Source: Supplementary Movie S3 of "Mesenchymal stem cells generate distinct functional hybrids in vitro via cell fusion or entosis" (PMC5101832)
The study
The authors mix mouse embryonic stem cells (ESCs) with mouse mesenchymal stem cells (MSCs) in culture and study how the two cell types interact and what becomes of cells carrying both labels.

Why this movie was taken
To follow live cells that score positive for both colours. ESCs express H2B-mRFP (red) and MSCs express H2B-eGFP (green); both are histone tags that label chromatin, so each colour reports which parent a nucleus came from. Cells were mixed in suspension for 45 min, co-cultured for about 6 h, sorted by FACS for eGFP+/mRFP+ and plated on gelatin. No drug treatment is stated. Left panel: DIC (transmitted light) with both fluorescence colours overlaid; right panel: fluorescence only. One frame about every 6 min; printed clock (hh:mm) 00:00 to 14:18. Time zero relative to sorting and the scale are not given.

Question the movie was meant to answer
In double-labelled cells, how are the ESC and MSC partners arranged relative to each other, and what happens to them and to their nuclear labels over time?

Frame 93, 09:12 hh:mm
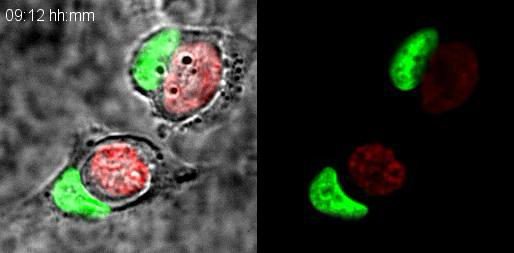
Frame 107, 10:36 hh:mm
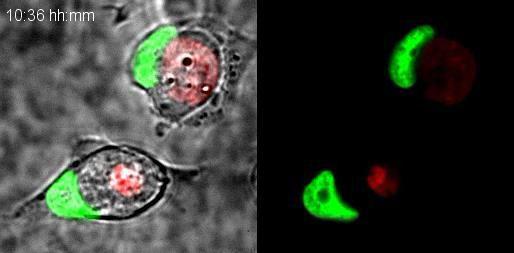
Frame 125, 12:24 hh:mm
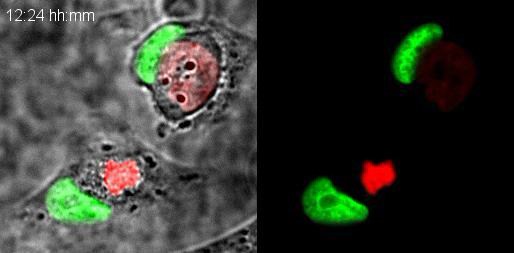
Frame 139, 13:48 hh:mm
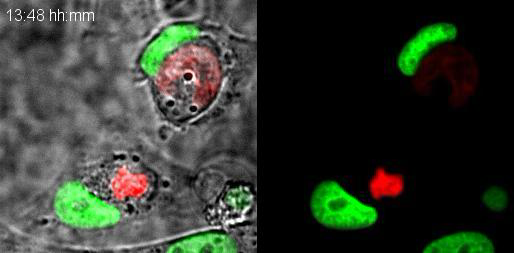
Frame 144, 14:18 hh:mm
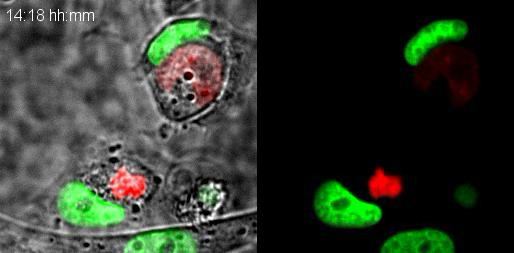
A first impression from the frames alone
The host nucleus springs back as soon as its guest collapses. The MSC nucleus stays a thin crescent or triangle against the ESC for hours. It begins to broaden in the same 6 min step in which the heavy ESC outline is lost (10:42 to 10:48), and becomes a full bean within about 25 min. The timing suggests that an enclosed living cell was holding the host nucleus under reversible load, so the host nucleus may act as a readout of guest pressure. Flattening of outer cells after inner-cell death is known in tumour-cell entosis. A rapid nuclear rebound in an MSC hosting an ESC seems less explored. Flattening of the whole host could also contribute.

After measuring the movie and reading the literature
Host nucleus widens when its enclosed guest deflates
In one filmed pair of cells, a stem cell's nucleus that was dented by a cell living inside it widened by about a quarter in 24 minutes when that guest abruptly deflated; the cause was not tested, and similar widening also happened without a deflating guest.

What was not tested comes first: nuclear volume, tension and guest puncture cannot be examined in these single-plane movies, and the available check, whether host nuclei broaden without guest collapse, came out partly against the claim.

A mouse MSC holds a living ESC in a vacuole, its own nucleus pressed into a crescent. The event reported by the first reader is real, in 1 of 1 guest deflations. Between 10:42 and 10:48 the heavy guest outline is lost; in that step the host nucleus gains 11% projected area, 27% by 24 min, and its dent mostly fills (solidity 0.896 to 0.950 in 18 min). The one-frame step is about 4.7 times the step-to-step SD of frames 41-107. The neighbouring nucleus, guest intact, does not expand.

Two details change the reading. Guest chromatin condensed about 40 minutes earlier, at frames 100-102; its look suggests mitotic entry, which is inference. The outline stayed full and the host nucleus did not broaden, so the host followed loss of guest or vacuole volume. And the nucleus was not simply held thin: at frames 67-80 it broadened 31% with the guest intact. Over 72 minutes that rise equals the event; only its speed differs. The dent had also begun to ease slightly over frames 105-108, and part of the area gain was lost by frame 125 while integrated signal swung from 389k to 301k, so focus or axial change contributes.

Other movies divide. In S8 a guest escapes and the dented host nucleus becomes smooth within three frames, area unchanged, supporting removal of an indenter without death. In S7 a dying guest gives slow rounding, no jump. In S4 the host nucleus broadens by half as the host spreads with its guest inside. In S6 it changes both ways with the vacuole occupied.

My commitment, about 60%: the guest is a space-filling indenter, and its deflation lets this host flatten and its nucleus round out. Seen: shape and timing. Untested: cause. 'Springs back' is too strong; recovery takes many minutes, and nuclear-mechanics work argues against stored elastic recovery on long time scales.

The source-paper figures opened show crescent nuclei beside whole guests and oval ones after degradation, but the text read does not mention the change. The nearest paper opened, PMC10787830, already filmed guest-induced host-nucleus deformation with H2B. What remains new is the timing of one release. Z-stacks through many guest deaths and escapes would decide.

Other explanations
1. Host flattening or settling alone, with no guest load on the nucleus (about 20%). For: S4 nucleus goes from 1552 px (frame 1) to 2346 px (frame 81), aspect ratio 2.25 to 1.07, with the guest inside while the host spreads (an early dip to about 1100 px may be focus). Against: in S8 the dent vanishes with area nearly unchanged (2539 to 2551 px, frames 31-34).
2. Optical-plane or tilt change of the locally settling cell (about 14%). For: one plane; frames 1-25 co-vary with focus; guest red signal also rises 114k to 171k at frames 108-109; integrated green signal swings 345k-389k-301k later. Against: the dent fills and the upper pair is unchanged.
3. Active nuclear volume gain or response to guest death (about 3%). For: integrated signal +8% at the step. Against: focus and fewer saturated pixels (15% to 4%) can explain it; no 3D data.
4. Ordinary fluctuation or coincidence (about 3%). For: n = 1, and an equal 72 min rise occurred earlier. Against: the one-frame area step is about 4.7 SD and synchronous.

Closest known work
Nearest, opened: PMC10787830. Live H2B-GFP/LifeAct movie of Hep3B entosis; outer nucleus changes shape because the inner nucleus 'pushes and deforms it', then the guest is degraded over about 10 h. Left as new here: only the timing of one host-nucleus recovery against guest outline loss, in a heterotypic MSC/ESC pair.
PMC9102690 (opened): review; host nucleus deformed by the guest, linked to aneuploidy. No recovery in passages read.
PMC5505699 (opened): mitotic entosis; inner corpse shrinks over time. No host-nucleus rebound in passages read.
PMC10418304 (opened): crescent nucleus as a scoring criterion, fixed tissue.
PMC9376816 (opened): nuclei bypass obstacles with deep invaginations, drop-like surface tension. Same kind of physics, external obstacles.
Abstract only: PMC10120019 (lipid droplets deform nuclei), PMC8730821 (viscous nuclear shaping), PMC4177564 (MSC nuclear shape follows spreading).

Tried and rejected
Global focus jump, duplicated frame and threshold choice as sole causes: rejected; local focus or tilt NOT excluded. Guest chromatin collapse as trigger: unlikely, precedes by 6-8 frames. Guest-area versus host-shape correlation: dropped, DIC tracer switches boundary before frame 89. Main-movie panel of a check tracked the upper nucleus and serves only as the intact-guest comparison. S7 solidity fall after about frame 110 may be a mask effect of the overlapping red guest and was not interpreted. S5 not testable. Search for parasite-vacuole analogues gave no host-nucleus rebound in the abstracts. A 'pressure gauge' reading: rejected as unsupported.

